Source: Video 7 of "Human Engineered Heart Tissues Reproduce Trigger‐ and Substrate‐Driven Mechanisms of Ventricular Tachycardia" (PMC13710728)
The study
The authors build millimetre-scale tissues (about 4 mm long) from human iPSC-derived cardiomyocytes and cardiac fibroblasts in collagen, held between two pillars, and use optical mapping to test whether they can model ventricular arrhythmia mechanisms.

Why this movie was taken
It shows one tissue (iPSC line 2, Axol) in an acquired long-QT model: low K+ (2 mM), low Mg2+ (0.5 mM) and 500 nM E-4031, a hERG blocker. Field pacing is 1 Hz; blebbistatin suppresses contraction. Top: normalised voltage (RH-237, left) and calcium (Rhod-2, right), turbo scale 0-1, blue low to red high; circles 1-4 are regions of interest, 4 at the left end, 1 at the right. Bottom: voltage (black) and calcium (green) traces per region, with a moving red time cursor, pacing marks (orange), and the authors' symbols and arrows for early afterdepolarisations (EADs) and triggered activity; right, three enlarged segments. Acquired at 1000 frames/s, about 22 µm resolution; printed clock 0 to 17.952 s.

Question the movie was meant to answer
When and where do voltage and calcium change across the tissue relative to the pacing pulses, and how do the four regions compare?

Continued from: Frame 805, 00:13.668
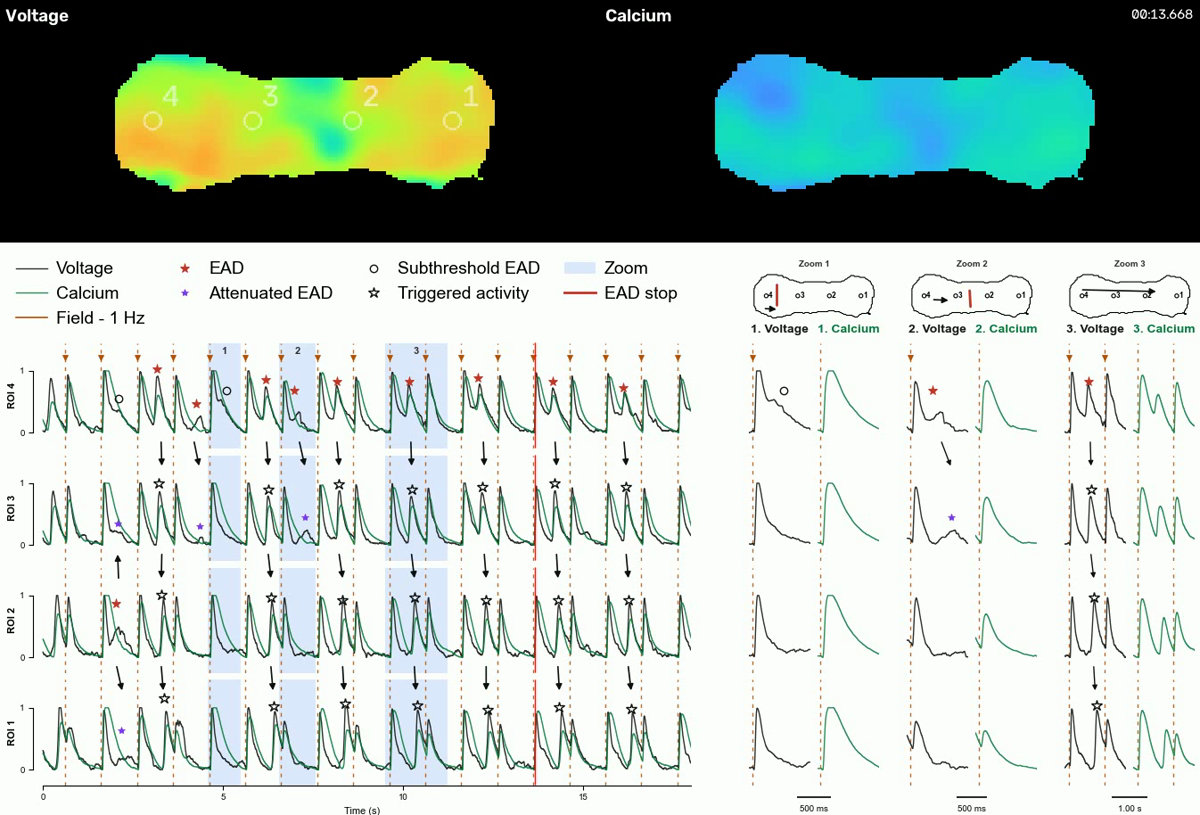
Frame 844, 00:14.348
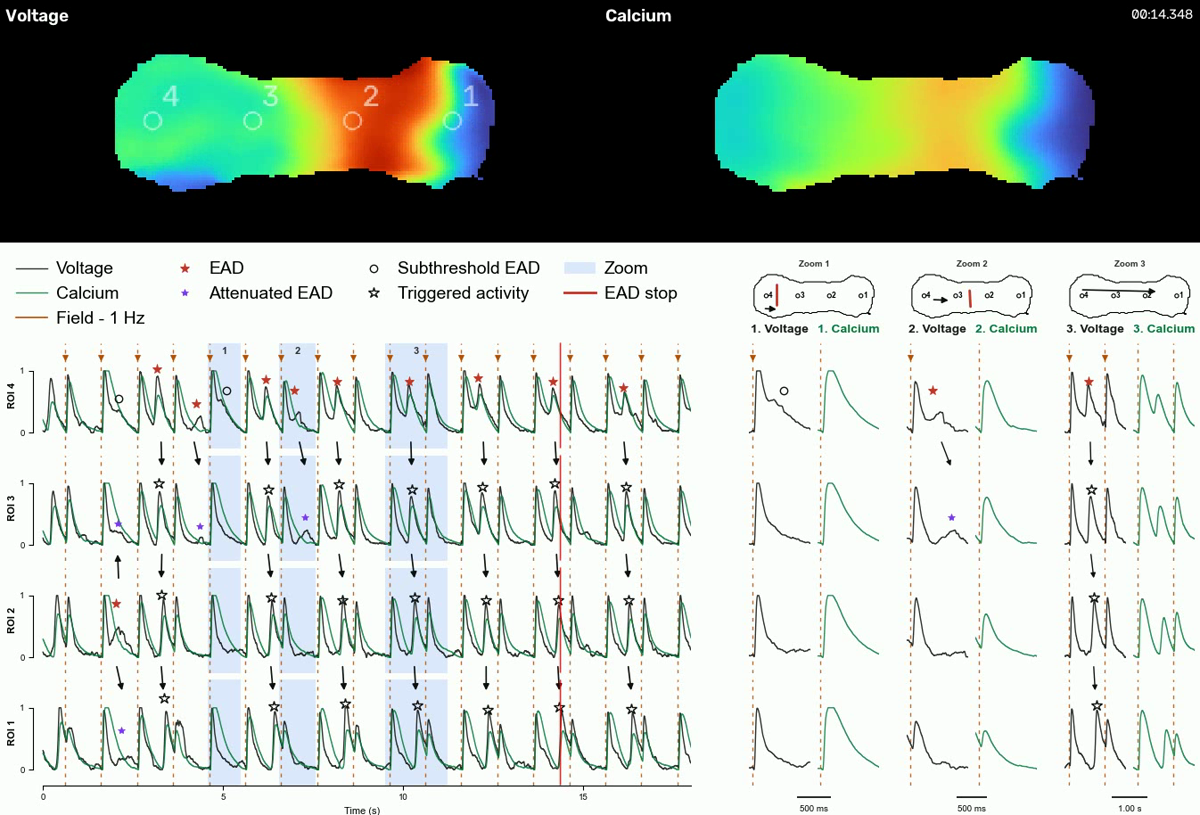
After a full rest, the tissue again turns a paced beat into an EAD that recruits its neighbours. Calcium peaks almost uniformly by 13.770 s, and the cells then repolarise everywhere except beyond region 4. That end is still partly depolarised at 14.008 s and fires by 14.110 s, before any new pulse. Its calcium is slightly higher beforehand, but voltage already differs more, so reactivated L-type current remains likelier than a calcium-driven origin, without excluding it.

The wave, with Rhod-2 rising behind it, is between regions 3 and 2 by 14.212 s and approaches region 1 by 14.348 s, while region 4 is already repolarising. It travels at 1 to 1.4 cm/s and shows no obvious hold-up where cells lagged after the pulse, which supports uneven field excitation rather than poor conduction there. Near region 1 both fronts lead along the edges, perhaps because cells are better aligned or coupled there.

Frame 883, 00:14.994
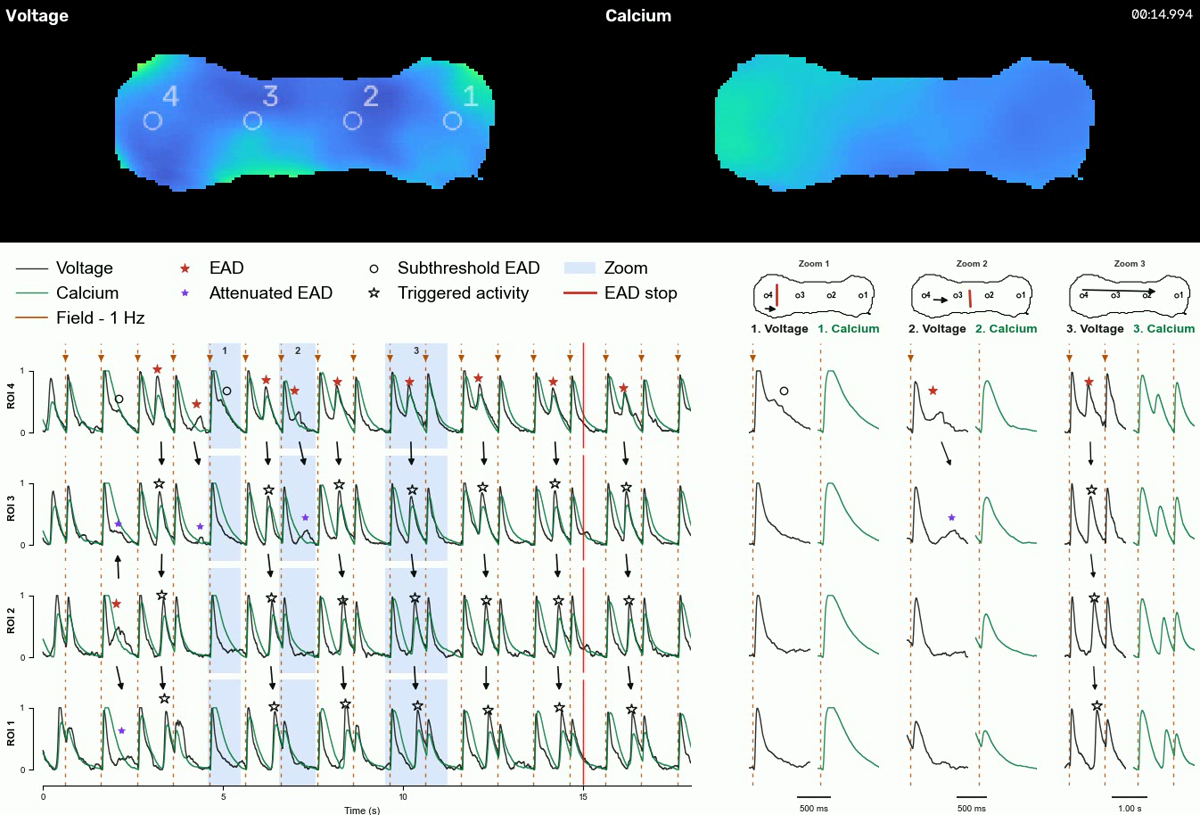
The triggered beat captures region 1, and the closely following paced beat is brief, though one edge does not stay quiet. Voltage peaks at region 1 by 14.450 s, together with its own large Rhod-2 transient, confirming full capture. Just after the next pulse, at 14.654 s, region 1 is still partly depolarised and carries residual calcium, whereas region 4's calcium is at its minimum. By 14.756 s the pulse has excited the whole tissue, and Rhod-2 is graded from region 4 down to region 1, again fitting incomplete recovery of calcium entry and release in the cells activated last.

Voltage is mostly low by 14.892 s, but cells along the edge beside region 3 are more depolarised at 14.994 s. This may be a small EAD, since it follows repolarisation so closely, and the trace ahead shows only a small, unmarked bump at region 3. Calcium is slightly lower there, so local overload is not evident, although bleed-through could hide it.

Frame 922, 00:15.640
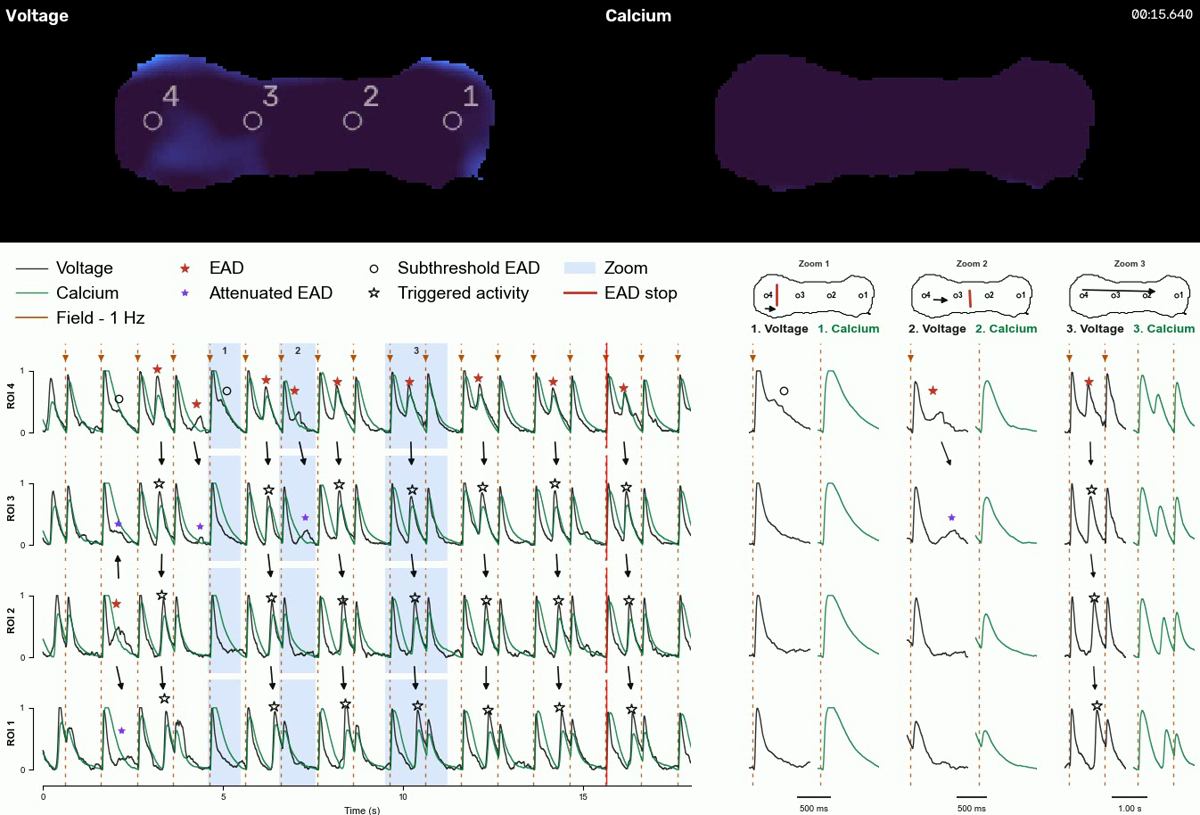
The small EAD beside region 3 lengthens along its edge toward region 2 by 15.096 s, then nearly fades by 15.232 s without crossing the tissue. This supports the previous reading of a small, non-propagating EAD, with too little inward current to recruit its coupled neighbours.

Cells at the edge between regions 2 and 1 then depolarise modestly from 15.334 to 15.436 s and subside by 15.538 s. This site was also active at 5.338 and 11.458 s, so its cells are probably persistently excitable. They may fire on their own or be nudged by current left from the fading EAD; the dip between the two events argues against simple continuous conduction.

Rhod-2 falls throughout and is lowest beneath this patch, again consistent with bleed-through, so calcium cannot settle the cause. By 15.640 s calcium is uniformly minimal and voltage nearly so, with only faint depolarisation around regions 4 and 3. The tissue therefore meets the next pulse well recovered, as it did before the previous captured EADs.

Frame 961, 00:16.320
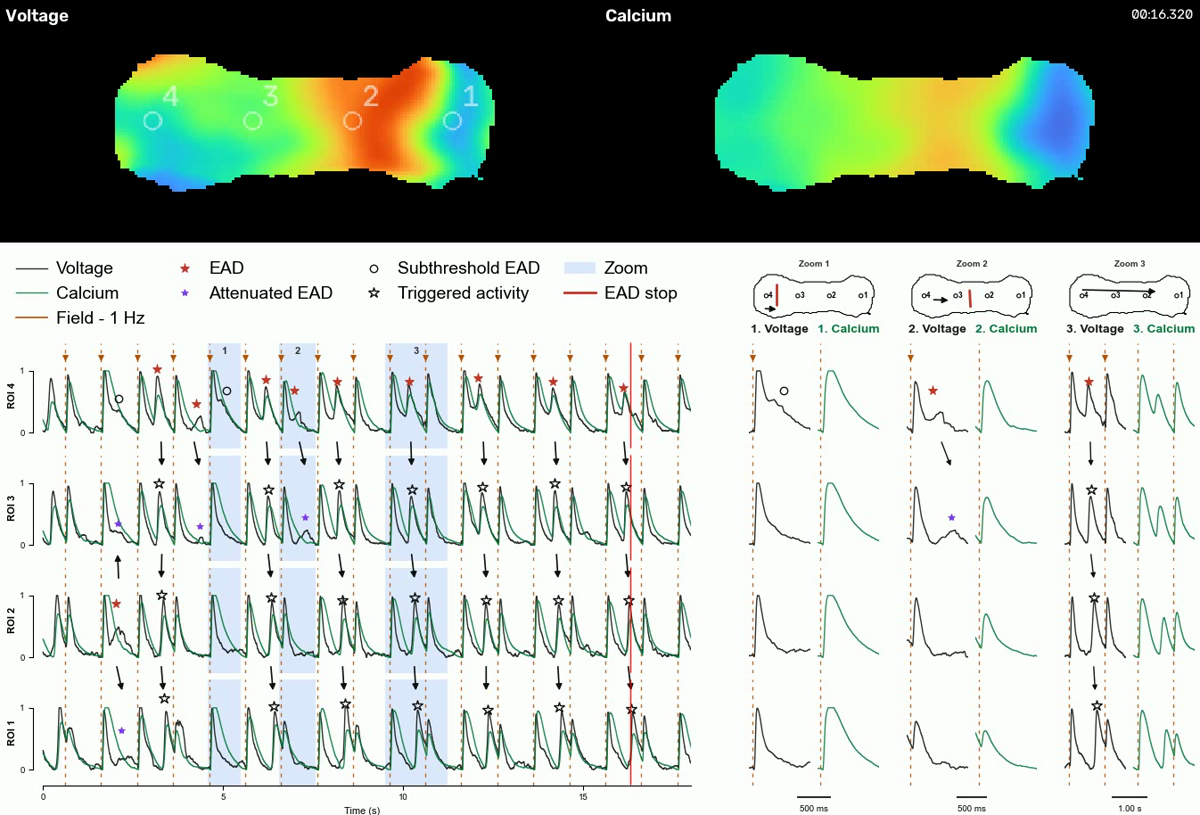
The tissue repeats its two-second alternation: a rested paced beat again ends in an EAD at the region 4 end that becomes a propagating beat. The small edge depolarisations during the preceding pause did not disrupt this, presumably because they excited too few cells to change recovery elsewhere.

Calcium is near maximal throughout by 15.776 s. By 15.980 s edge cells near regions 4 and 1 are both less repolarised than the middle, yet only the region 4 end fires, by 16.116 s. Calcium there is slightly higher beforehand. Bleed-through of the kind suspected earlier would lower it, so a calcium-driven contribution through sodium-calcium exchange remains possible alongside reactivated L-type current.

The front leads along both edges, reaches region 2 soon after 16.218 s and approaches region 1 by 16.320 s, at about 1.4 cm/s, slightly faster than the earlier triggered beats. Rhod-2 follows but peaks lower than after the pulse, probably because the sarcoplasmic reticulum and release channels have had little time to recover.

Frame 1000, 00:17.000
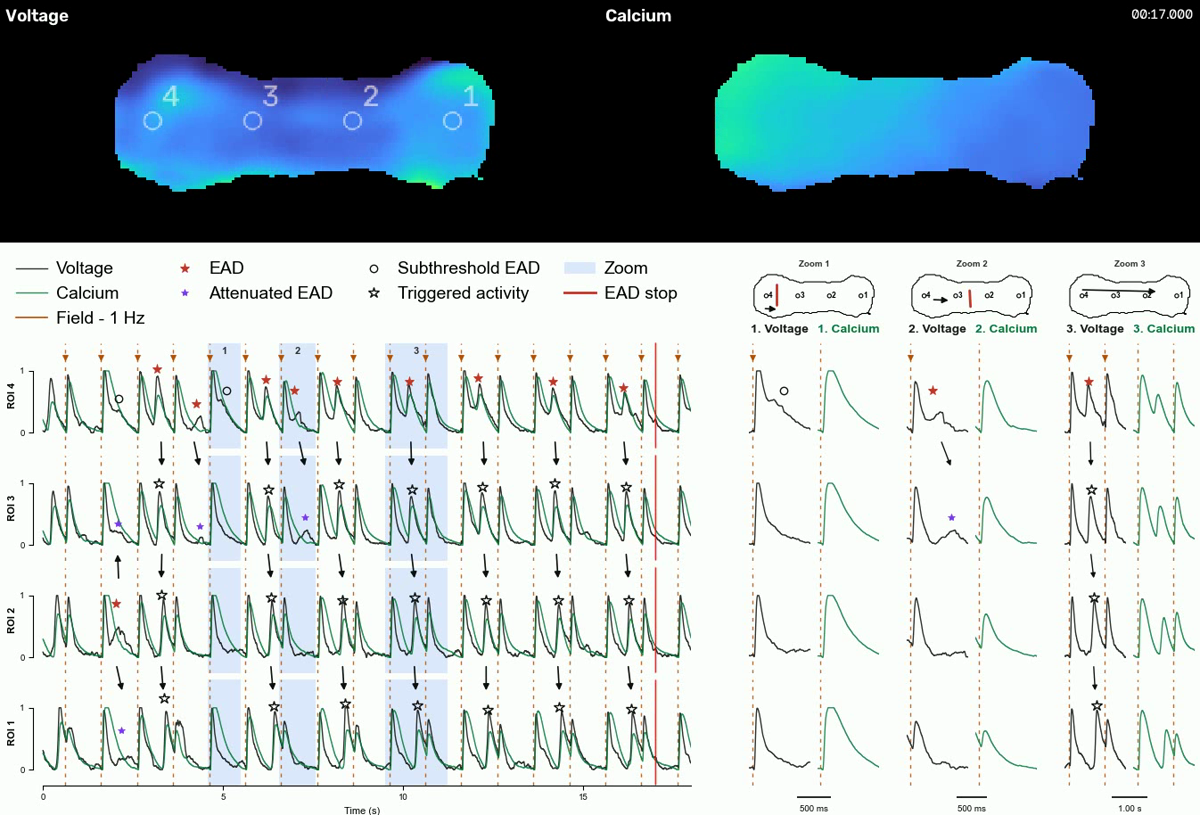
The triggered beat captures the whole tissue, and the closely following paced beat again repolarises without a propagating EAD. Region 1 depolarises strongly by 16.422 s and produces its own Rhod-2 transient, confirming that the wave arrived as a regenerating beat.

At 16.660 s, just after the next pulse, voltage is rising in all regions while calcium is still low, as expected if field depolarisation precedes calcium release. By 16.762 s Rhod-2 is graded from region 4 down to region 1. Cells around region 1 had fired only about 0.3 s before the pulse, so their calcium entry and release pathways are probably only partly recovered. Their calcium nevertheless rises clearly, so these pathways are not fully refractory.

By 17.000 s edge cells on both sides of region 1 remain partly depolarised without recruiting neighbours. Their calcium is the lowest in the tissue, giving no sign of local overload, although bleed-through could contribute. Slow final repolarisation after late activation is the simplest explanation.

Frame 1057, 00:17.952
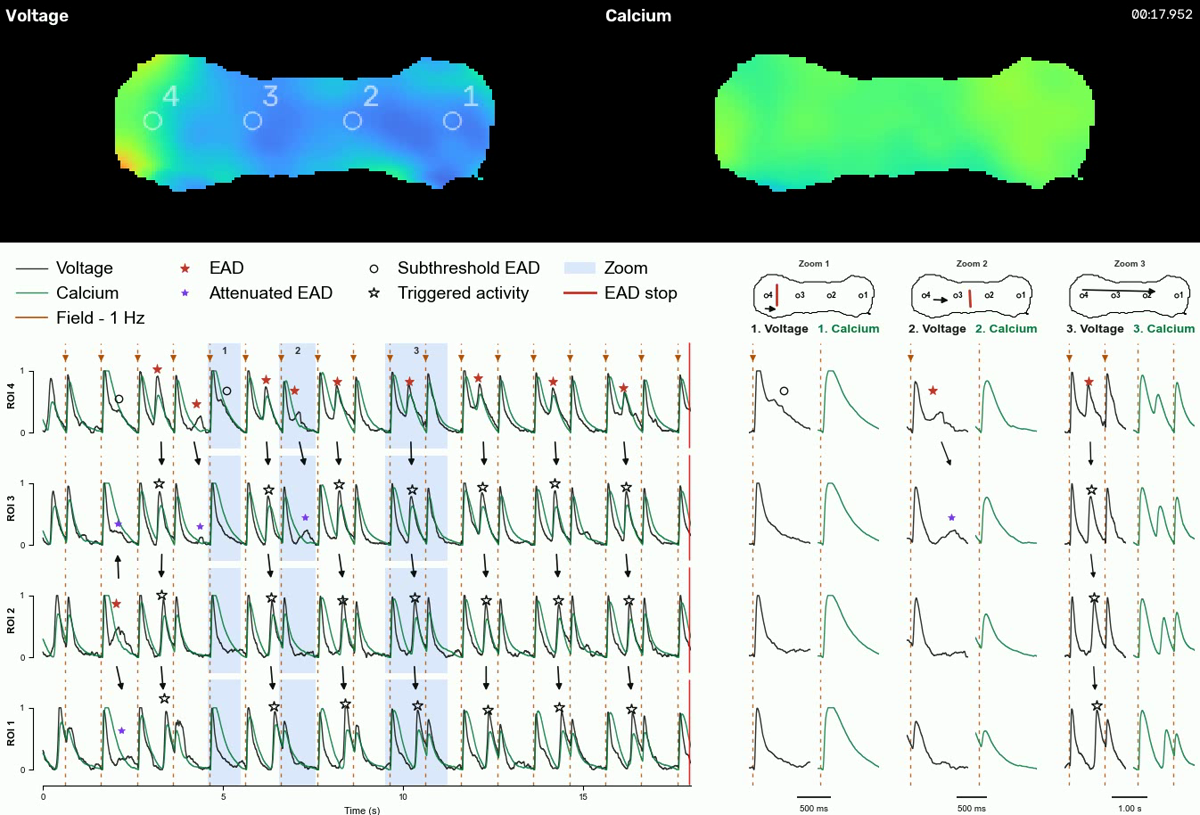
The tissue rests, takes another paced beat, and returns to the state that preceded its captured EADs, but the recording stops before the outcome. The edge cells beside region 1 repolarise by 17.306 s without firing, supporting slow final repolarisation there. The region 4 end also stays quiet through the pause, again arguing against simple automaticity. Calcium is minimal throughout by 17.612 s, so the cells meet the pulse well recovered, and by 17.782 s voltage and Rhod-2 are high in all four regions.

By 17.952 s regions 3 to 1 have largely repolarised, while cells beyond region 4 remain depolarised, most strongly at the corners. Rhod-2 is slightly higher around region 1, which is not the depolarised end, so calcium overload is an unlikely cause, though bleed-through limits that comparison. Locally weak repolarisation reserve probably makes region 4's end the recurring EAD source, with region 1 usually activated last. Whether this depolarisation would fade or capture is unseen.

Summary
This tissue is a coupled sheet of cardiomyocytes in which IKr block and low potassium shrink repolarisation reserve. A prolonged action potential can then give an EAD, probably by reactivating L-type current. Coupled, recovered neighbours either drain that current or fire.

An unpaced wave crosses from region 4 to region 1 at about 0.15–0.41 s. The first marked EAD arises beside region 2 near 2.0 s and fades. The region 4 end then becomes the main source, but its EADs fail near 4.3, 5.1 and 7.1 s. Others capture the whole tissue near 3.1, 6.1, 8.1, 10.1, 12.1, 14.1 and 16.1 s, each wave carrying a new Rhod-2 transient.

All seven captures follow paced beats that had no full beat in the preceding second; both EADs after closely coupled pulses (3.6 and 6.6 s) fail. From 7.6 s the tissue alternates: a rested paced beat leads to a propagating EAD, and the next, closely following beat does not. Size of the source and recovery of neighbours probably decide capture. The recording ends at 17.952 s with the region 4 end again slow to repolarise.

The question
The movie answers timing and location clearly, but mechanism only partly. Pulses excite all four regions within about 20 ms of one another, with calcium following voltage. Captured EADs fire region 4 a steady 0.41–0.48 s after its paced upstroke, between pulses, then pass 3 and 2 to reach 1 about 0.25 s later (14.110–14.355 s). Region 4 therefore recovers first, whereas region 1 meets the next pulse partly depolarised and calcium-loaded (8.6, 14.654 s). Failed EADs fade on the way, without a second propagated calcium transient (1.972–2.584, 4.05–4.556, 6.834–7.412 s). Normalised signals hide take-off potential. Calcium beyond region 4 is level with or slightly above the other end before capture, so a calcium contribution is not excluded. In rabbit hearts with E-4031, low potassium and low magnesium, nifedipine abolished torsades and blocking sarcoplasmic reticulum cycling reduced it, so both sources matter there (PMC4395163).

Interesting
The two-second alternation is stable over five cycles; its cause is less certain. Region 4's voltage usually falls faster after the closely coupled pulse (below 40% in 0.13–0.16 s, against 0.19 s or more after rested pulses), while other regions change little. This suggests that the source, rather than the whole tissue, loses its long action potential. The 10.6 s beat is an exception, prolonged by an edge focus. Omitting the pulse after a triggered beat, or varying the pacing rate, would test it.

Several strong edge foci lack a calcium transient. Rhod-2 there falls as voltage rises (4.1 and 10.6 s), pointing to dye bleed-through or edge movement. The field-paced control tissue shows no such foci, so they are not a general edge fault, but unnormalised signals in both channels are needed to judge them. One recurring site lies between regions 2 and 1, active near 2.1–2.5, 5.2–5.6, 7.8–8.2, 11.3–11.6, 13.2 and 15.4 s, without capture. Low repolarisation reserve or automaticity could explain it; unpaced recordings, L-type block and staining for cell density and connexin 43 would help.

Triggered waves cross at only 1.2–1.4 cm/s, more than ten times slower than in the study's point-paced control tissue, with edges leading near region 1 (14.348 s). Calcium-current-driven conduction, weak coupling, reduced sodium current or fibroblast load are guesses. In models, about 70 contiguous EAD cells suffice in a one-dimensional cable but 7,000 in a sheet, and weaker coupling lowers the number needed in three-dimensional tissue (PMC3573324), so slow conduction and easy capture may share a cause. Point pacing this tissue before and after E-4031, with L-type and sodium block, could separate them.

